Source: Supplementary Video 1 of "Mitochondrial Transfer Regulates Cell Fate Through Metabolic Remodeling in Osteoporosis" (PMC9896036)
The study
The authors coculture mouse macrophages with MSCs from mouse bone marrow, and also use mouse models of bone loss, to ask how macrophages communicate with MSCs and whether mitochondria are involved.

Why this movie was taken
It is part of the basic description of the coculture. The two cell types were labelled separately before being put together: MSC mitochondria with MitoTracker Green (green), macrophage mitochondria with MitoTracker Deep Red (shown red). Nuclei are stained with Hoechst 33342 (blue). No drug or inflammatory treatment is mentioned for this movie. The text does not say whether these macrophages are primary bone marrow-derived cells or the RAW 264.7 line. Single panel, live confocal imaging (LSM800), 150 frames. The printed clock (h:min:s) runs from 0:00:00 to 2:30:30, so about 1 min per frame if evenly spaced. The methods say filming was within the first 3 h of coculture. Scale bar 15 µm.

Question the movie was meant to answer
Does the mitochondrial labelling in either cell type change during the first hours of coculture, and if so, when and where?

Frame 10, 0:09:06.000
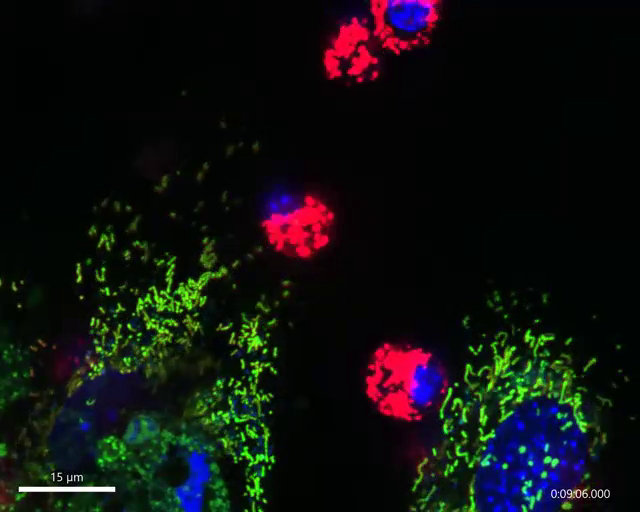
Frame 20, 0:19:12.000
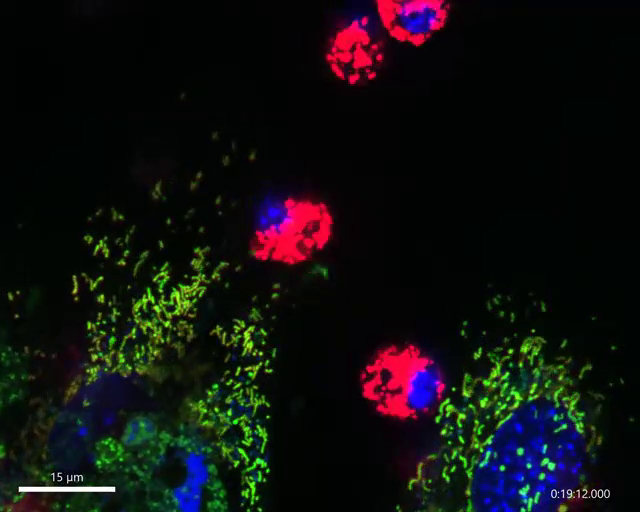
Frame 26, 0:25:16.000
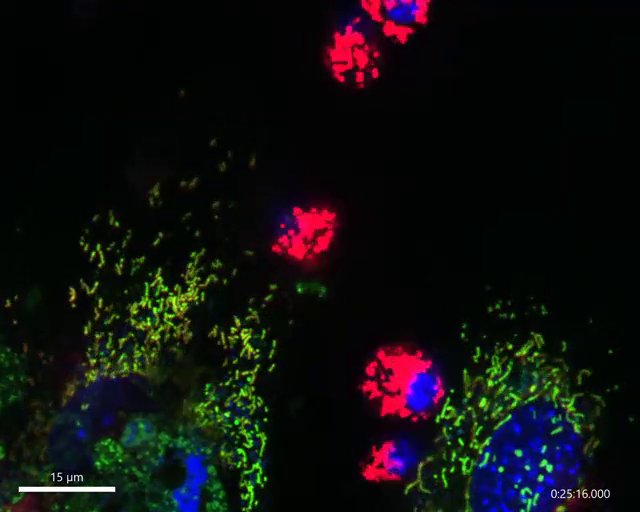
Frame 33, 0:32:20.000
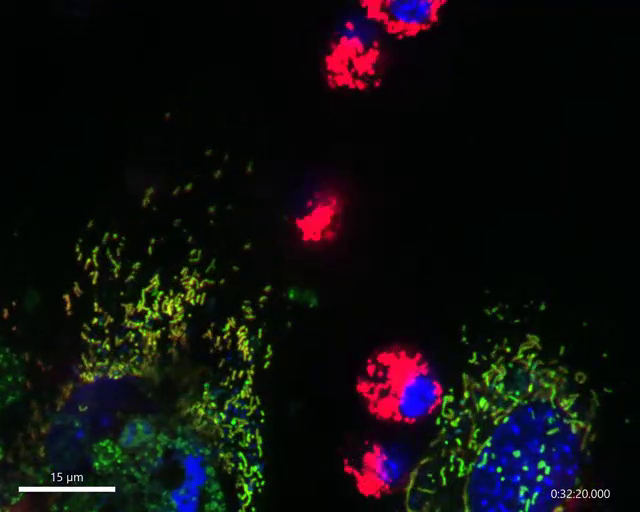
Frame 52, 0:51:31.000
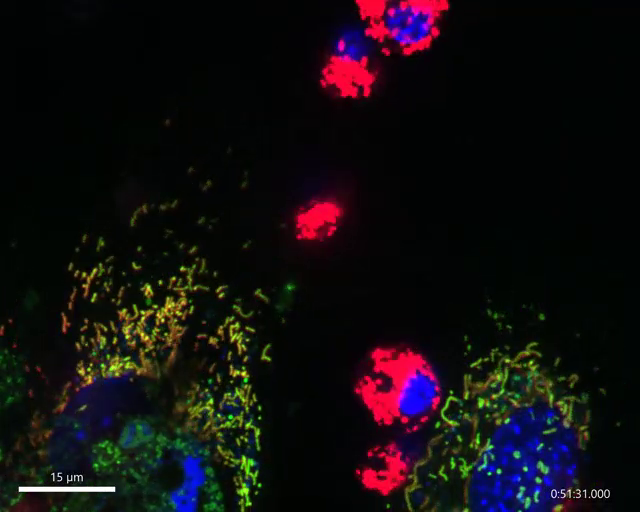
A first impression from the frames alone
MSC mitochondria gain the macrophage label gradually and network-wide, with no visible arrival of macrophage organelles. Frames: rods that begin mainly MitoTracker Green become mixed and then Deep Red-weighted in place, including far from visible macrophages, with no bright macrophage-like cluster crossing. My earlier comparisons found Deep Red rising while Green fell, so Green fading alone cannot explain it. Knowledge: potential-sensitive dyes can leak and restain polarized mitochondria, and organelle transfer also occurs in other cocultures. Inference: this looks more like dye redistribution than delivery of discrete organelles, although many small deliveries followed by fusion could look similar. This matters because an end-point image of double-labelled MSC mitochondria would look like transfer.

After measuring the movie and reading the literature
Dye spread may mimic mitochondria moving between cells
In a film presented as macrophages giving mitochondria to stem cells, both stem cells' own mitochondria slowly take on the macrophage dye without any clear arrival of macrophage mitochondria, which is what leaking dye would look like, although small deliveries on top of existing mitochondria would have been missed.

What cannot be tested comes first. The movie has no genetic mitochondrial tag, no single-label time-lapse and no conditioned-medium control, and shows only two stem cells. It can describe how the colour changes, not prove what carried it.

The change is real in 2 of 2 stem cells. At matched green, mitochondrial red rises from 42 to 188 in the left cell and 28 to 119 in the right, against 19 to 30 in green vacuoles; macrophage red and background do not rise in step. It is gradual: 369 of 427 track fragments redden, and large sudden rises are no commoner than falls, 11 against 13. I tested that test: it catches injected steps of 0.3 in over 90% of tracks, 0.2 in about 60%, and 0.1 almost never. So large jumps are rare and small ones unknown.

No repeated arrivals are seen. In the first 60 frames there are four spot detections over the left cell, probably one object, and none well inside the right. Pasted-in macrophage organelles were found 199 of 200 times in gaps, but only 21 of 200 on top of existing mitochondria. Arrival directly on the network therefore cannot be judged. Nearness is mixed: the more distant left cell reddens somewhat earlier, yet within the right cell tracks nearer macrophages redden faster (rho -0.24), and macrophages out of focus may sit by the left cell.

The simplest account is dye leaving macrophages and restaining stem-cell mitochondria, about 75%. Filter-separated stem cells still show red along their network (Fig 1c), and a later study with genetic controls saw this with Deep Red in neurons (PMC13030966); another saw MitoTracker Red leave macrophages without tagged mitochondria (PMC10917768). Many small deliveries with fusion keep about 20%. Dynasore cut the signal to a fifth, though it also suppresses respiration; other transwell histograms are broad, partly at baseline; and the authors have electron micrographs and Tom20-GFP data that this movie cannot contradict.

The paper reports the double label as organelle transfer, with no dye-leak discussion in the passages read (Figs 1, 3, S1, S2, S4). The first reader's observation holds; the interpretation is favoured, not shown. The caveat is known, so this is one more case of it. Time-lapse of macrophages carrying both Deep Red and Tom20-GFP, plus filtered medium, would decide.

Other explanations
1. Many small mitochondria or mitochondrial vesicles enter and fuse: about 20%. For: dynasore, TEM, Tom20-GFP; faster slope nearer macrophages in 1 of 2 cells; steps of 0.1 and arrivals on top of the network are undetectable here. Against: gradual gain in separate short rods in 2 of 2 cells, no large-step excess, no repeated arrivals in gaps.
2. Dye or membrane passed by contact: part of the 75%, not separable. For: PMC10917768 needed contact; transwell signal is lower, 9- v 36-fold; right-cell nearness effect. Against: transwell signal persists; the left cell, with no visible contact, is somewhat ahead, but may have unseen macrophages.
3. Unbound dye left after washing: part of the 75%. Three PBS washes are stated for the flow assay, not clearly for the movie. The slow start is against one initial pulse.
4. Bleaching, gain or focus only: <3% (matched green); focus and retraction do distort absolute values.
5. Green dye turning far-red: about 2%. Vacuoles gain little and MSC-alone red is dark in Fig 1c, but no MSC-alone time-lapse exists.

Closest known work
Nearest: PMC13030966 (opened): astrocyte-to-neuron, MitoTracker including Deep Red and Green restains recipient mitochondria within minutes while GFP-tagged mitochondria do not cross; conditioned medium suffices, filtration reduces but does not abolish. Same: dye, live restaining. Differs: cells, genetic control.
PMC10917768 (opened): mouse macrophage lines, MSC donors and red cells pass MitoTracker Red far more than COX8a/TOM20-GFP; contact needed. Same: macrophage donors, same caveat. Differs: dye, no macrophage-to-MSC pair.
PMC7650611 (opened, passages): dynasore suppresses respiration in intact cells.
PMC12209926 and PMC11996913 (search abstracts only, not opened): absence of donor haematopoietic mitochondria in human stromal cells; megakaryocyte-to-MSC transfer.
Left as new: only that this macrophage-to-MSC movie, 2 cells, shows the dye-transfer-like pattern.

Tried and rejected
Gain or bleaching alone: rejected. My earlier claim that the spot detector would have seen any arrival: withdrawn, 21/200 when overlaid on mitochondria. Earlier claim that the contacted cell reaches half its gain at frame 121 v 61-77: withdrawn as distorted by late retraction in a fixed box; by red fraction the lag is smaller (73 v 48-67). Earlier claim of no nearness effect: narrowed, since right-cell slopes show one (rho -0.24). Earlier claim of a whole-population transwell shift: kept only for Fig 1d; Fig S4j is broad and partly at baseline. Red spots at frames 13-16 on the left: diffuse blur with at most a small compact spot at frame 15, one possible arrival not excluded. First tracking mixed vacuoles with mitochondria and was redone. Green blob as colour control: unusable. Cause of green loss (bleaching, quenching, displacement) left open; vacuole green also falls 40%.

